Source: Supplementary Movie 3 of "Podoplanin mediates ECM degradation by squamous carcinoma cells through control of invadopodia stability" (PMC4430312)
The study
The authors examine podoplanin, a transmembrane glycoprotein often raised in squamous cell carcinomas, and ask whether it has a part in invadopodia, the actin-rich membrane projections that invasive cells use to degrade extracellular matrix. They work mainly with HN5, a human squamous carcinoma cell line.

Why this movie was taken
It compares living HN5 cells with and without podoplanin. Three panels, labelled left to right: Control Sc (control shRNA), PDPNshRNA3 and PDPNshRNA4 (two different shRNAs that deplete podoplanin). All cells express Lifeact-GFP, which marks F-actin, shown in greyscale. Cells were plated on unlabelled, glutaraldehyde-crosslinked gelatin for 3 h and then filmed by time-lapse confocal microscopy. The paper identifies invadopodia as actin-rich dots at the bottom of the cell; the gelatin is not visible, so matrix degradation cannot be seen here. No clock or scale bar is visible in the frames seen, and the frame interval for this movie is not clearly stated.

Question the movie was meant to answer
How do the number and lifetime of invadopodia compare between control and podoplanin-depleted cells?

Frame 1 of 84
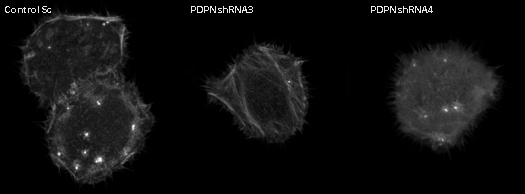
These squamous carcinoma cells build invadopodia on their underside, where they grip the gelatin. In other invasive cells, N-WASP and Arp2/3 assemble each branched actin core with cortactin, Tks5 stabilises it, and MT1-MMP delivered there digests matrix. A core persists only while assembly outpaces disassembly, so lifetime reports stability and number reflects both initiation and persistence. Podoplanin's short cytoplasmic tail binds ezrin and moesin and can influence RhoA signalling, giving it a plausible route to this actin; the movie tests whether losing it alters invadopodia.

After 3 h on gelatin, all the cells have spread and carry fine, filopodia-like spikes or retraction fibres at their edges. Control cells already differ: the lower one holds roughly eight or more compact Lifeact-rich puncta, several well inside the margin as expected of invadopodia, while its neighbour has only a few small ones and thick edge bundles. The PDPNshRNA3 cell puts its F-actin mainly into long, probably contractile bundles, with one clear punctum. The PDPNshRNA4 cell still forms about five ventral puncta plus a small cluster at its edge, some with faint actin haloes, so depletion has not abolished core assembly. Its diffuse signal may reflect unbound Lifeact or focal height. One frame cannot reveal lifetimes, and so few cells cannot settle numbers.

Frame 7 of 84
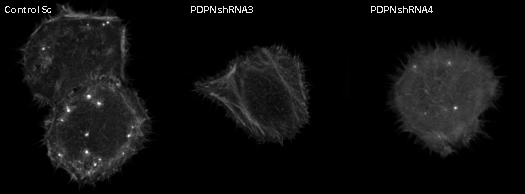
The control cell keeps its invadopodia supplied with actin while starting new ones, so initiation and persistence both sustain its number. In the lower control cell, two central cores and one nearer its neighbour persist throughout. The upper of the central pair swells around frame 3 with fine radiating filaments, then dims without vanishing, suggesting that polymerisation fluctuates within a stable core. A new core appears faintly beside the one nearest the neighbour by frame 3 and strengthens through frame 7, while the large cluster near the opposite margin quickly breaks into a diffuse cloud and smaller puncta, probably by disassembly and local re-nucleation.

The PDPNshRNA3 cell assembles a second core as its first fades, but loses both by frame 5 and replaces neither, while keeping its bundles and extending a pointed protrusion. The PDPNshRNA4 cell loses one of its brightest cores and its edge cluster, yet at least three others persist. Podoplanin depletion therefore does not make every core short-lived; the interval is too brief for full lifetimes.

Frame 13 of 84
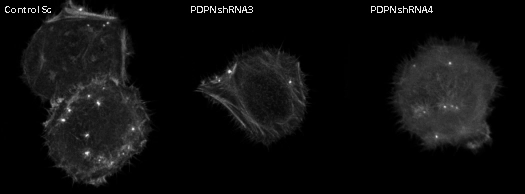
The control cell maintains a stable set of invadopodia while turning over others, mostly near its margin. In the lower cell, the two central cores, two near one side and one of the pair facing its neighbour all persist. Its former partner disperses into a diffuse cloud at frame 8, and a small punctum later forms nearby. Most marginal cores fade or break up by frame 13, one after swelling over frames 8-10, but another beside it dims at frames 8-9, recovers and is still compact at frame 13. This suggests that core-stabilising machinery, perhaps including adhesion, differs between sites within one cell.

The PDPNshRNA4 cell keeps two cores near one edge, although one fades, and a basal one brightens from frame 8. Its brightest core enlarges around frame 9, then gives way to a cloud and a row of small puncta, and a second core breaks into a cloud at frame 13, probably by disassembly with local re-nucleation. Control cores break up similarly, so this behaviour is not unique to depletion.

The PDPNshRNA3 cell stays without clear cores until frame 12, then assembles puncta at the base of its protrusion and near the opposite edge. It can still initiate actin foci, though those beside bundles could be adhesion-associated.

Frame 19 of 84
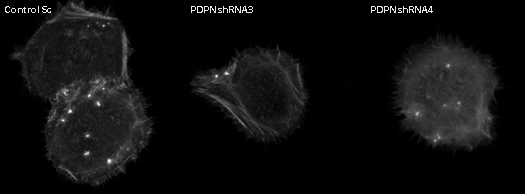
The lower control cell keeps its inner invadopodia running while sites near its free margin start and lose cores quickly. Its two central cores, two along one side and two facing its neighbour all last through frame 19, though their actin content fluctuates and the lowest becomes two-lobed. At the margin, one core is gone by frame 16. Another appears at frame 14, peaks around frames 15–16 and is lost by frame 19, while a third forms nearby and strengthens. That looks like separate assembly and disassembly rather than one moving core, possibly with actin regulators being locally reused.

The PDPNshRNA4 cell can still build cores: its dispersed cloud clears and a bright punctum assembles there by frames 17–18. Its upper and lower cores persist, the lower as a changing cluster, but the central row weakens to two faint puncta. The PDPNshRNA3 cell loses the punctum opposite its protrusion by frame 16; those at the protrusion's base rearrange beside bundles, so they may be adhesion-linked. Maintenance looks weaker in these depleted cells, but one cell per shRNA cannot establish that.

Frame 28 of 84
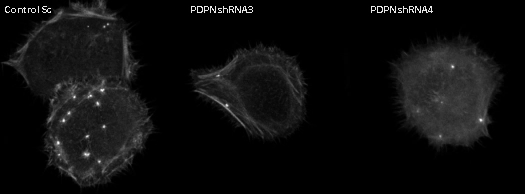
The lower control cell now gains invadopodia because new cores form while old ones survive. Its two central cores, the pair along one side and those facing its neighbour persist, so clear puncta rise from about eight to twelve. An isolated core nucleates under the cell body at frame 25 and strengthens steadily, while others establish near the margin. Fine filaments radiate from the central cores, perhaps anchoring them. The bright marginal core instead fragments by frames 22–23, leaving a small punctum nearby.

The PDPNshRNA4 cell initiates cores but holds them less steadily. Its central pair brightens through frame 23, then fades into faint remnants; its upper core nearly disappears at frame 25, and a punctum returns almost at the same site, suggesting local reassembly. A new edge punctum persists from frame 22. The PDPNshRNA3 cell keeps only puncta beside its bundles, possibly adhesion-linked. The contrast increasingly suggests weaker maintenance after depletion, although the upper control cell also has few puncta.

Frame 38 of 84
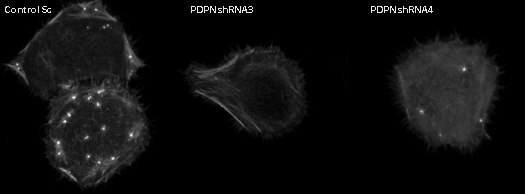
The lower control cell absorbs the loss of one of its oldest invadopodia because most others stay assembled and new ones form. The lower of its two original central cores widens into a row at frame 30, breaks up and is almost gone by frame 33; a small punctum then builds at nearly the same spot, fitting disassembly with local re-nucleation. Its original partner, the isolated core that nucleated at frame 25 and the side pairs persist, and a core at one margin strengthens from frame 35. The upper control cell keeps three small puncta and adds several at its bundled edges; these may be adhesion-linked.

The PDPNshRNA3 cell still initiates actin foci but does not hold them: a cluster on its body appears at frame 31 and is gone by frame 35, and no clear punctum remains by frame 38. The PDPNshRNA4 cell is mixed. Its upper core dims at frames 33-34, then recovers slightly displaced; an existing punctum brightens, the edge one persists but dims, and the central remnants vanish. It opens no new site in this interval, while the control cell opens several. Scarce initiation is therefore as visible as weak maintenance in these depleted cells, and unequal between the two.

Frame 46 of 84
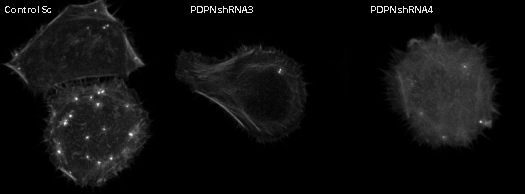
The PDPNshRNA4 cell takes apart its strongest invadopodium and starts rebuilding at the same place. Its upper core is compact through frame 39, spreads into radiating filaments by frames 41-42 and is only a faint cloud at frame 43; small puncta return by frame 45 and one strengthens by frame 46. The site probably retains adhesion or scaffold proteins that re-nucleate actin after the core collapses. Another core fades steadily, yet the edge punctum, present since frame 22, endures beside a newly ruffling margin, and a weak basal core has lasted since about frame 8, so some depleted-cell foci are long-lived.

The PDPNshRNA3 cell stays without clear cores until frame 45, then builds a close pair by frame 46 at the spot where its body cluster stood at frames 31-34, again showing that it can initiate and perhaps reuse a site.

The lower control cell gains a marginal core from frame 39, while one of a marginal pair dims to a faint spot by frame 46. Its two inner cores, one original and one from frame 25, and most others hold, so its number changes little. Its neighbour keeps three small inner puncta while its facing edge pulls into a concave actin bundle with fine fibres spanning the gap, probably through contraction.

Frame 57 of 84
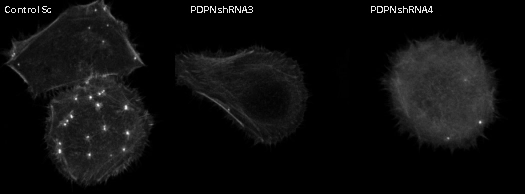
The lower control cell keeps nearly all its invadopodia while replacing the few it loses, so its number stays fairly steady. Its two inner cores persist, though the one born at frame 25 becomes elongated or two-lobed. A core near its base peaks around frame 50 and is gone by frame 54, while a new one near the margin flickers at frame 47, returns at frame 51 and survives. Another marginal core dims at frame 53 and recovers by frame 57, so reduced actin need not mean collapse. The concave gap with its neighbour fills with a ruffle around frame 53, probably as membrane protrusion renews contact.

The depleted cells lose cores without lasting replacement, but in different ways. In the PDPNshRNA3 cell the close pair dims by frame 50, and the same spot flares at frames 52 and 55 before going dark by frame 57, so it re-initiates without stabilising; a weak punctum also forms beside one bundle. In the PDPNshRNA4 cell, a core that starts beside its upper site at frame 47 peaks at frames 51-52 and fades, and an older core, at a site active since about frame 17, disperses by frame 55. Its edge punctum and a basal one still endure, so cores can be durable there; what is missing is renewal.

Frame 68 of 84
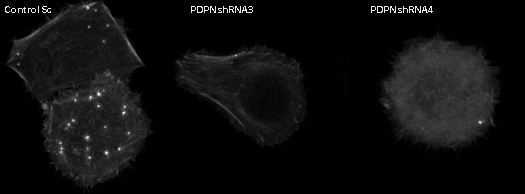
The lower control cell keeps its invadopodia number up by splitting or re-nucleating cores beside existing ones. A core near its base becomes two-lobed at frame 59 and is two distinct puncta from frame 61, and one near the free margin does the same by frame 63. Branched actin probably assembles beside an older core on a shared scaffold, although division and adjacent nucleation look alike here. A faint punctum near the base also strengthens by frame 63, splits and dims at frames 65-66, then recovers. The inner core born at frame 25 breaks into faint fragments at frame 66 after some 40 frames, leaving a weak punctum, while the original central core beside it, present since frame 1, brightens. Even durable cores decline, at different times.

The PDPNshRNA4 cell loses its basal core by frame 63, after more than 50 frames, without replacing it, leaving only the edge punctum held since frame 22. The PDPNshRNA3 cell loses its bundle-side punctum by frame 63 and forms another on the opposite edge bundle at frame 68, possibly adhesion-linked. Depletion now coincides with few cores, but not uniformly short lifetimes.

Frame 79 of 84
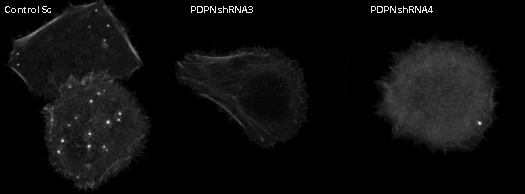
The lower control cell now loses even its oldest invadopodia, falling from about 18 puncta to 14, yet it still turns its sites over actively. The last of its original central cores swells over frames 67-69 and is gone by frame 71, after at least 70 frames; it returns in place at frames 74-75 and is bright again by frame 76. A core facing its neighbour, also present since frame 1, is bright at frames 74-75, breaks up at frame 76 and is not rebuilt. A basal core bright at frame 70 and one near the free margin bright at frame 73 likewise vanish within two frames. Disassembly probably overtakes assembly abruptly in such cores. A marginal pair falls to one and becomes two again by frame 78. Rebuilding in place suggests that scaffold or adhesion proteins outlast the actin, and because neighbouring cores brighten as others fade, focus drift alone cannot explain this.

The PDPNshRNA3 cell loses its bundle-side punctum by frame 72 and rebuilds it only briefly at frame 77. The PDPNshRNA4 cell extends and retracts a small protrusion but starts no new core. Its edge punctum still persists from frame 22, so depletion here goes with scarce cores and little renewal, not uniformly short lifetimes.

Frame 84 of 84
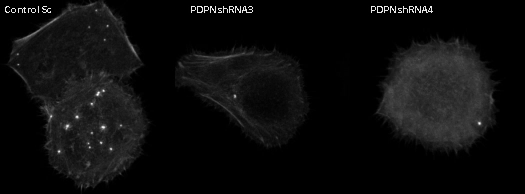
The lower control cell ends with its invadopodia number steady at about 15, because renewal again matches loss. Some cores swell and then divide: the one facing its neighbour and a basal one swell by frames 81-82, the basal one with radiating filaments, then each resolves into two small puncta at frame 83. Part of the branched actin is probably dismantled and re-nucleated on a surviving scaffold. The original central site, rebuilt only about seven frames ago, breaks up again at frames 81-82 and leaves a weak punctum, so its second core is much shorter-lived than its first. One marginal core disappears by frame 82, while the one beside it drops out at frame 81 and recovers in place. Two weak inner puncta strengthen into bright cores.

The PDPNshRNA3 cell makes a brief punctum on its upper bundle around frames 81-82, then a brighter one at the protrusion's base by frames 83-84, so initiation survives to the end. The PDPNshRNA4 cell adds nothing, yet its edge punctum outlasts the movie.

Overall, these cells support podoplanin sustaining a larger, renewing population of cores, rather than being required for assembly. With one depleted cell per shRNA and a sparsely dotted upper control cell, this remains suggestive.

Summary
Invadopodia in these carcinoma cells behave as a turning-over population: cell-wide number depends on both initiation and core persistence. Branched F-actin probably builds each core, as in other invasive cells, where Tks5 then stabilises it [PMC5099927]. The lower control cell rises from about eight Lifeact-rich puncta (frame 1) to about 14 (frame 38) and 18 (frame 68), then ends near 15 (frame 84). Of its two original central cores, the lower breaks up at frames 31-33 and is replaced almost in place, while the upper lasts until about frame 70; a third inner core lives from frame 25 to 66. Marginal cores mostly come and go faster. Its neighbour carries a few small puncta between contractile-looking bundles, two of them at sites held throughout the movie.

The PDPNshRNA3 cell stays rich in bundles and forms zero to a few puncta at a time, most lasting under ten frames. The PDPNshRNA4 cell starts with five or more puncta, opens its last new site at frame 47, and holds only one at its edge from frame 63 onward.

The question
The movie answers partly. On number, the lower control cell holds far more invadopodia-like puncta than either depleted cell, most clearly at frames 38, 68 and 84. On lifetime, the two depleted cells differ. PDPNshRNA3 foci are brief (frames 31-35 and 45-57). Several PDPNshRNA4 sites last as long as durable control cores: about 55 frames for the basal one and 63 or more for the edge one. That cell declines because lost cores are not renewed: none start after frame 47, while the lower control cell adds about a dozen, some by splitting or rebuilding. Depletion therefore permits assembly, goes with fewer cores and less renewal, and shortens lifetimes clearly only in the PDPNshRNA3 cell. The edge punctum stays sharp as others vanish, so overall focus loss or bleaching does not explain the decline. One cell per shRNA, a sparsely dotted but durable upper control cell, unknown frame interval and invisible degradation prevent a firm conclusion.

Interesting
Cores return where they collapsed (control, frames 31-36 and 71-75; PDPNshRNA4, frames 43-46; PDPNshRNA3, frames 31-34 and again 45-56). Adhesion or scaffold proteins may outlast the actin. I am moderately confident about the recurrence and less so about its cause; co-imaging Tks5, cortactin and Lifeact would test it.

Podoplanin may act after the actin core forms. In the study's Supplementary Movie 1, podoplanin-GFP is enriched around most actin cores, in places as a ring, but one core is bright by frame 10 and gains clear podoplanin only from about frame 90 to 100. This fits depleted cells still assembling cores. Confidence is low to moderate, since it rests on one such core; timing podoplanin arrival against remaining lifetime in many cores would test it.

Some large cores swell, at times with radiating filaments, before dispersing (control, frames 67-71 and 81-83; PDPNshRNA4, frames 39-43). Yet others swell and survive, and across the lower control cell a core's last frames are no brighter than any other stretch of its life. Overgrowth is therefore not a general trigger of disassembly here.

Cells dominated by actin bundles, the PDPNshRNA3 cell and upper control cell, have few or small puncta. In melanoma cells, losing PAK4 raises stress fibres, and invadopodium maturation needs RhoA suppressed locally [PMC5342596], so bundles and invadopodia may compete. Confidence is low: the PDPNshRNA4 cell loses cores without prominent bundles, and podoplanin is reported to activate RhoA elsewhere, so its loss need not favour bundles. Measuring RhoA and myosin activity with puncta across many cells, with and without mild ROCK inhibition, would test it.

